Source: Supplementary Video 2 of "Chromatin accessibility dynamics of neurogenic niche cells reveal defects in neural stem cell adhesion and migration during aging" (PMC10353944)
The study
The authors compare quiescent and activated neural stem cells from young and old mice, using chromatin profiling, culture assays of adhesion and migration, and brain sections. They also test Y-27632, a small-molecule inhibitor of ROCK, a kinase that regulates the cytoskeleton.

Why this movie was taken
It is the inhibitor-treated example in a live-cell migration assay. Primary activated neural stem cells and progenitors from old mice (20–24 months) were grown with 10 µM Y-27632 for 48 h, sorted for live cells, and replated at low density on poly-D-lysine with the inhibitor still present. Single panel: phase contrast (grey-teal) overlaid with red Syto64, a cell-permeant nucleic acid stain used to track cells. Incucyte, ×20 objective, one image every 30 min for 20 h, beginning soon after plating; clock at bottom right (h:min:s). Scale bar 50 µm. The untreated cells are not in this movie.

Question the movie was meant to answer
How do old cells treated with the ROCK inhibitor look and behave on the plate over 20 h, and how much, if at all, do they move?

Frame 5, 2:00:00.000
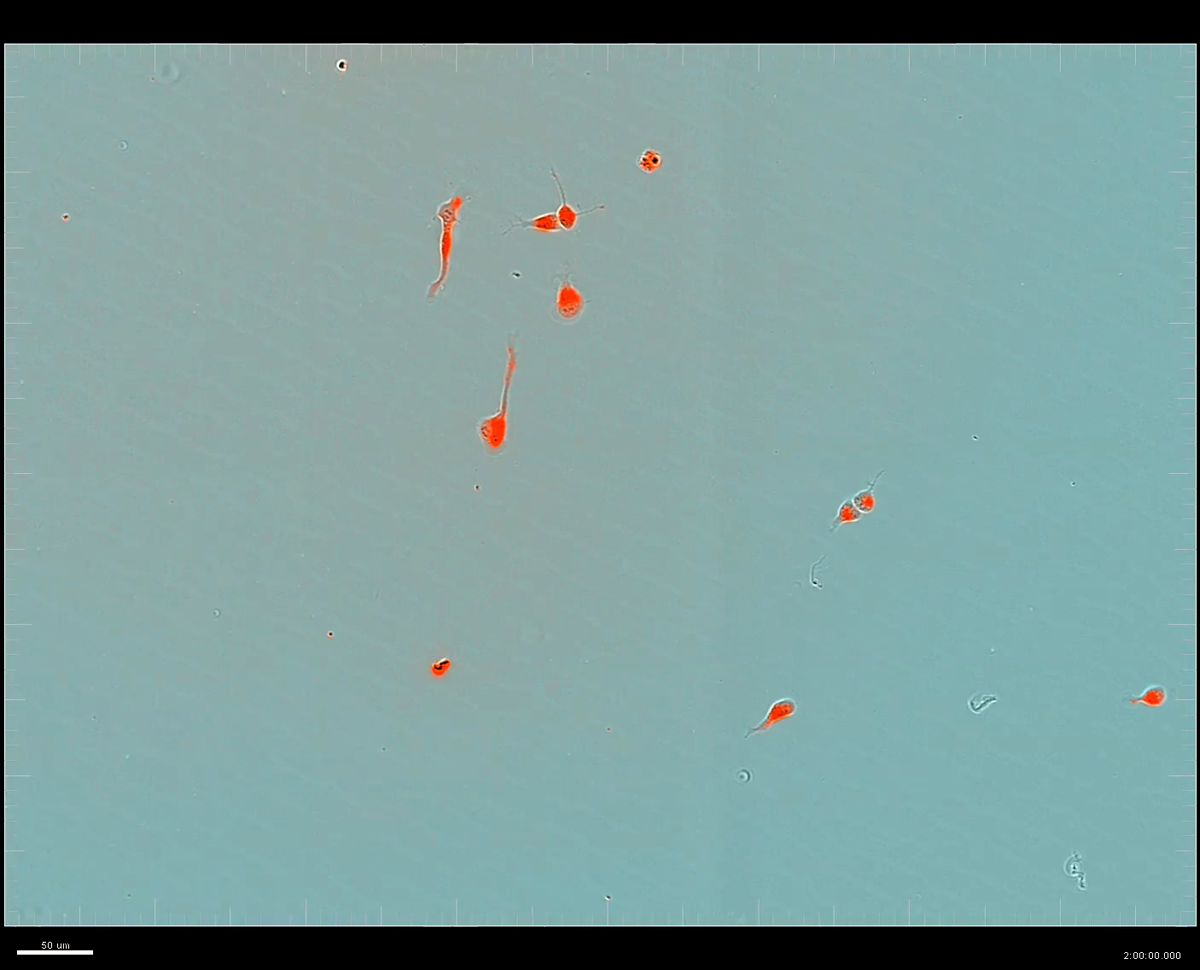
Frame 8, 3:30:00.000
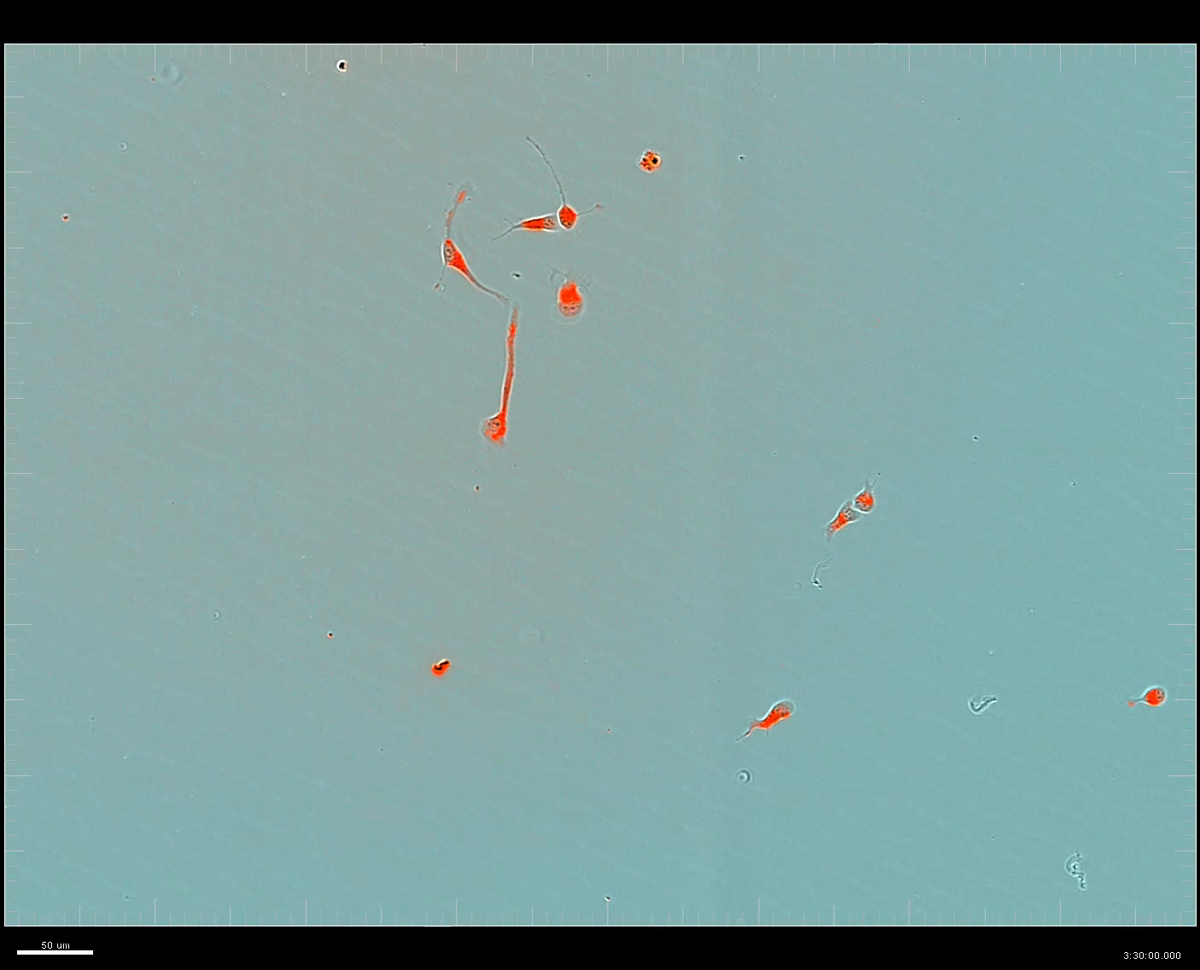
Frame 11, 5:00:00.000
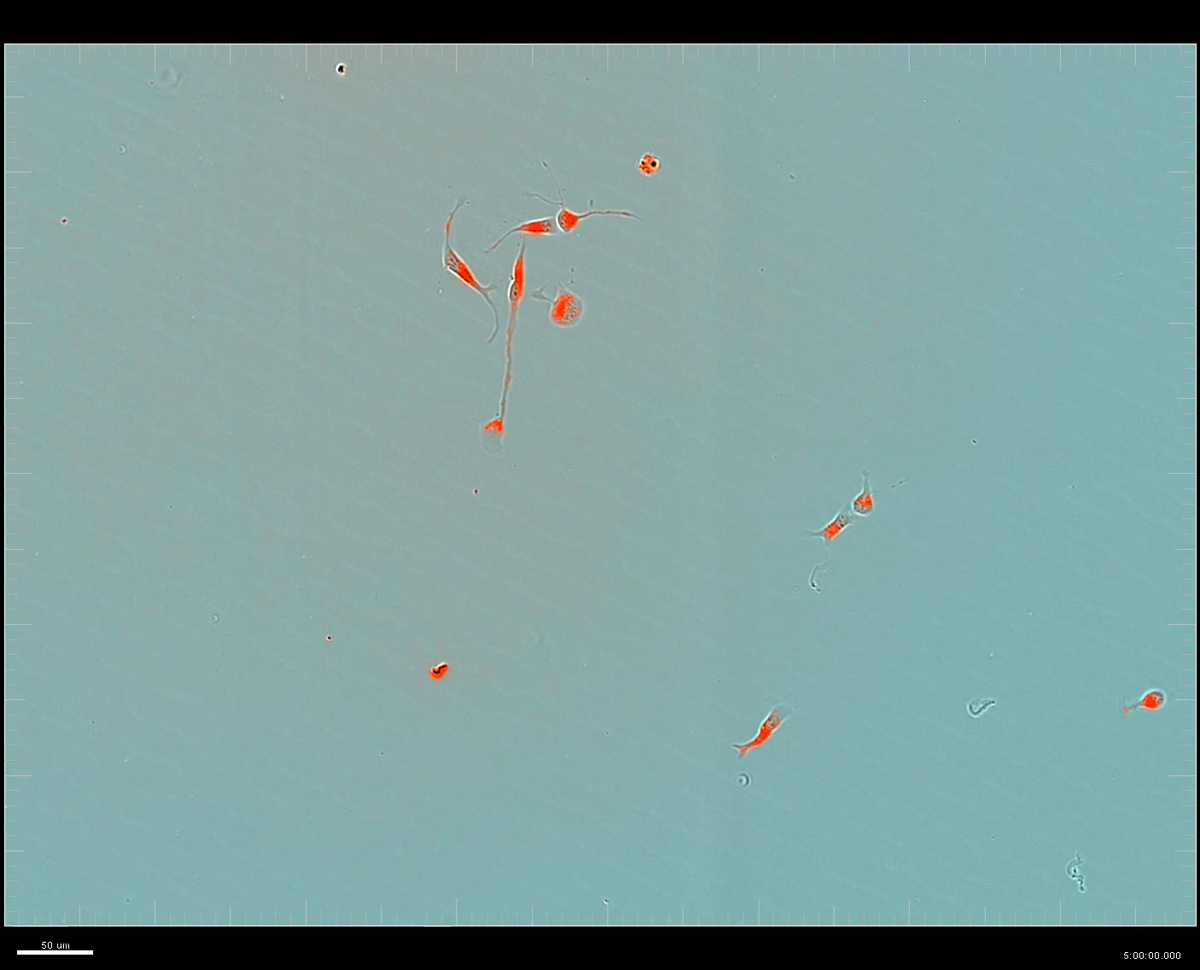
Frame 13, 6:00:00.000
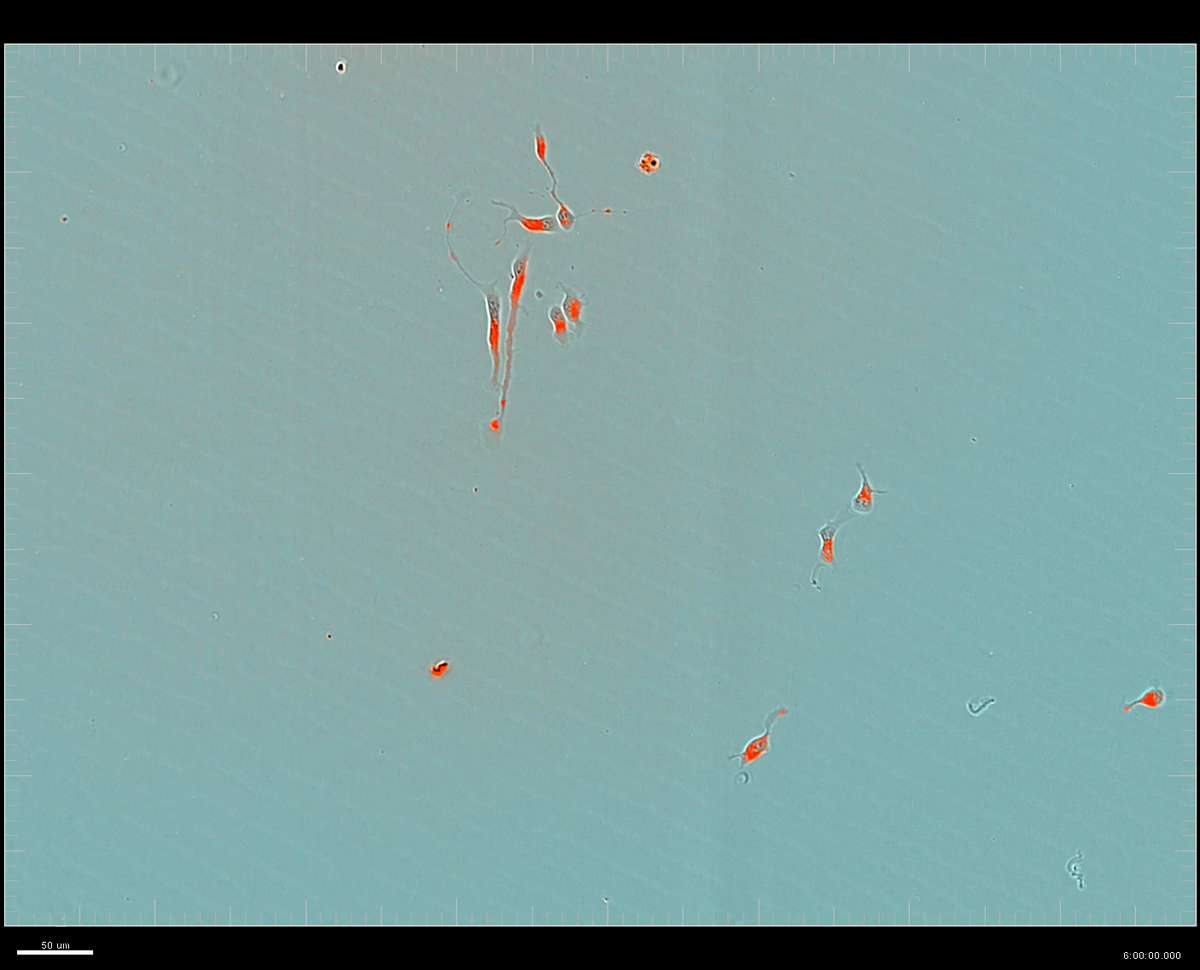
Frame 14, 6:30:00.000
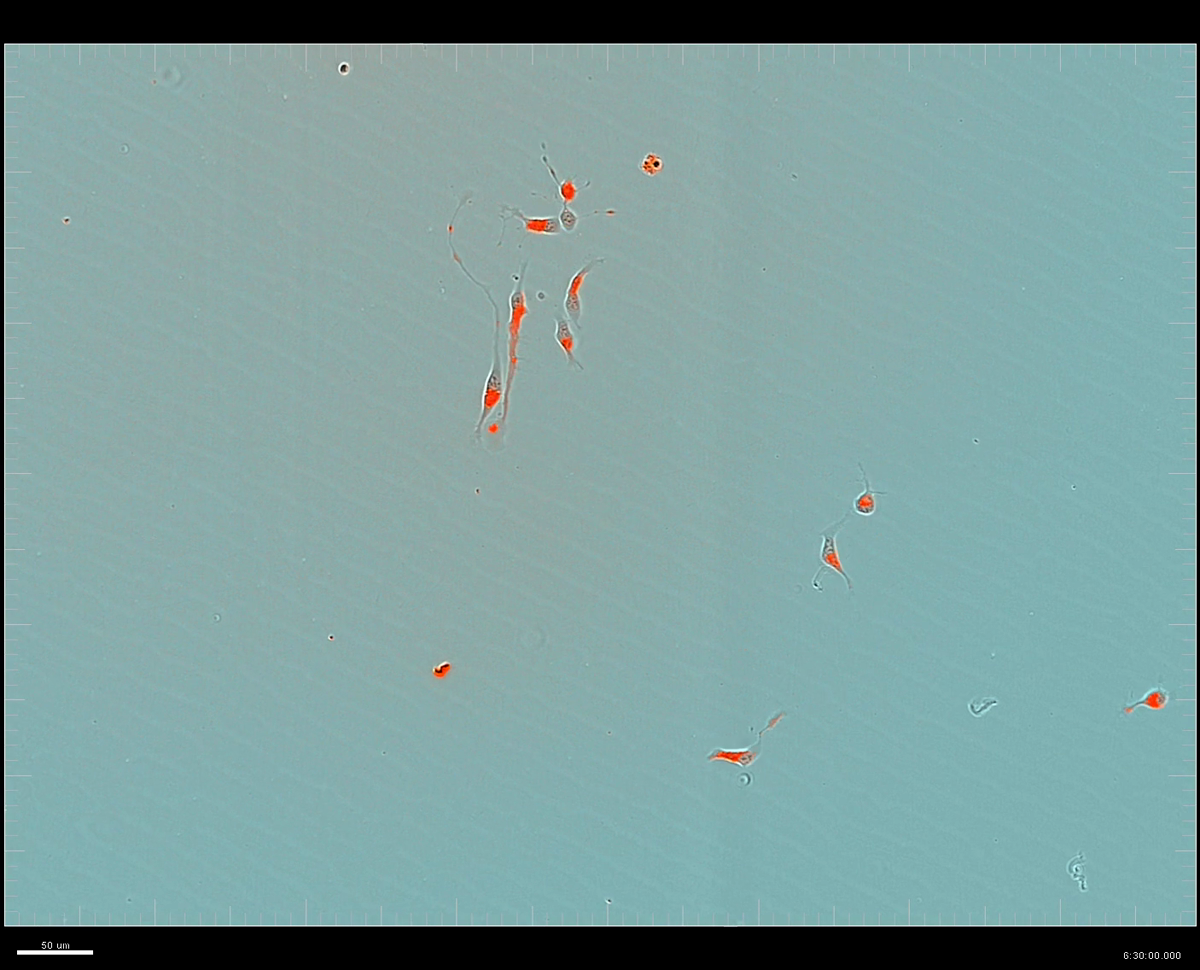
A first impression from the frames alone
The Syto64-stained mass changes side before the soma turns or reverses, so it may predict direction. Seen: within one soma, the stain sits on one side of a pale granular body. It enters a new process first, and the granular body usually follows 30-60 min later (frames 5-8, 13-15, 16-18, 36-38). In frames 15-16, cells moving in different directions have differently directed offsets, so a fixed channel shift cannot explain them. Inference: an internal repolarisation step comes before translocation, and the stain could be used to forecast reversals. The exception at frames 13-14, where the stain advanced and then fell back, suggests this step is necessary but not sufficient.

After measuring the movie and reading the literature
Stained cytoplasm leads; the nucleus usually follows
In a few crawling brain stem cells the dye appears to mark cytoplasm rather than the nucleus; it usually sits ahead and the pale nucleus-like body follows, but with one picture every 30 minutes it foretold only about half of the reversals and added little beyond the dye's own last step.

What counts against the finding comes first. At reversals of the nucleus, the stain offset already pointed the new way in 7 of 14 treated and 6 of 14 untreated events. The offset also tells little more than the stain's own last step: cosine 0.82 against 0.78 with the next nuclear step, better in 3 of 5 treated cells, and 41 against 42 of 50 turns given the right side. It does not forecast where the stain itself will go.

What is seen is nonetheless real. Old progenitors treated with ROCK inhibitor show a Syto64-bright mass beside a pale, spotted oval. Debris rules out channel shift: at most 2 px, against 11-17 px in cells. I placed the oval by eye in five motile cells over 140 steps. The oval-to-stain vector predicts the oval's next step better than its previous step does in 5 of 5 cells (0.82 versus 0.65), far above time-shifted data. When the vector flips, the oval goes the new way in 11 of 12 scorable cases; in 8 of 13 flips the oval was not yet moving that way.

My reading is that the oval is the nucleus and the red mass is cytoplasm, which runs into processes and remains in a fragment left behind. There is no DNA marker, so this is inferred. Cytoplasm moves, then the nucleus catches up. Whether an internal repolarisation causes the move is untested. 'Necessary' is neither shown nor refuted: in 12 of the 15 unanticipated reversals the stain moved the same way and further within the same 30 minutes. The upper cell at frames 35-36 is one of these, so it is not an example of advance warning.

The untreated movie shows the same order in 7 of 8 segments relative to nuclear history (0.63 versus 0.39), but weakly (R2 0.22), with two segments near zero or below, and only after I enlarged a first, non-significant sample. No drug effect is claimed.

The source paper pictures the static offset in the Fig 7a insets without comment; in the passages, figures and supplement opened I found no analysis of it. The mechanism is known: interneurons move the centrosome first and the nucleus after, including at reversals (PMC10695954), granule neurons show two-stroke motility (PMC5331215), and in RPE1 cells the nucleus-Golgi axis aligns with motion but does not predict escape direction (PMC8963884). Only the cell type and setting are left as new.

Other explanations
1. Channel misregistration: debris <=2 px, cells 11-17 px in many directions. <2%.
2. Red = nucleus, pale body = vacuole or granules. For: Syto64 is a nucleic-acid dye. Against: spotted oval; red in processes and in a fragment left behind. No DNA marker to settle it. About 7%.
3. Offset only summarises recent stain motion. Largely fits: 0.78 vs 0.82, side of turn 42 vs 41 of 50, reversals 7 vs 7 of 14. Against a complete account: R2 rises from 0.47 to 0.56 when the offset is added, and 6/8 untreated segments favour the offset. Compatible with the best explanation.
4. Shared nuclear-placement noise: added jitter does not raise the score, and two steps ahead the offset still scores 0.55 vs 0.43. Minor.
5. An internal decision step before every reversal (reader's strong form). Seen beforehand in 7/14 and 6/14; the rest cannot be ordered at 30 min. Needs 2-5 min imaging with centrosome/Golgi markers, which cannot be run here. About 25%.
6. A ROCK-inhibitor effect: same order in the untreated movie. <10% as the cause of the lead.

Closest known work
Nearest: PMC10695954 (interneurons, Nat Commun 2023; OPENED). Same: centrosome enters a swelling, then the nucleus follows; at drastic turns and polarity reversals the centrosome selects a new process into which the nucleus migrates. Differs: interneurons, cilium/centrosome markers.
PMC8963884 (RPE1, eLife 2022; OPENED). Same: nucleus-Golgi axis aligns with motion but its starting orientation does not predict escape direction; both align together about 2 h before escape; protrusions precede trafficking by about 20 min. Differs: Golgi marker, epithelial cells, start of motion.
PMC5331215 (granule neurons, Nat Commun 2017; OPENED). Same: two-stroke cycle, organelles first. Differs: cell type, cytoskeletal focus.
PMC12229862 and PMC5842503: search results only, not opened.
Left as new: only the cell type and setting (old adult SVZ progenitors on flat PDL, with and without Y-27632) and a label-cheap measure of the lag.

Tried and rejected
Automatic nuclear detection failed for touching cells; replaced by hand placement. First reversal test required two successive steps >8 px and gave 2/8; it left out reversals with a pause, so I redid it: 7/14. First untreated sample not significant; enlarged from 5 to 8 segments after seeing that result, both reported. My earlier reading that the upper cell at f35-36 turned nucleus-first is withdrawn: stain and nucleus reversed in the same interval, the stain further. Testing the offset against the stain's own history removed most of its apparent extra forecast. Not annotated: lower-right treated cells, the exiting upper cell, and untreated pair c14. No drug difference claimed.

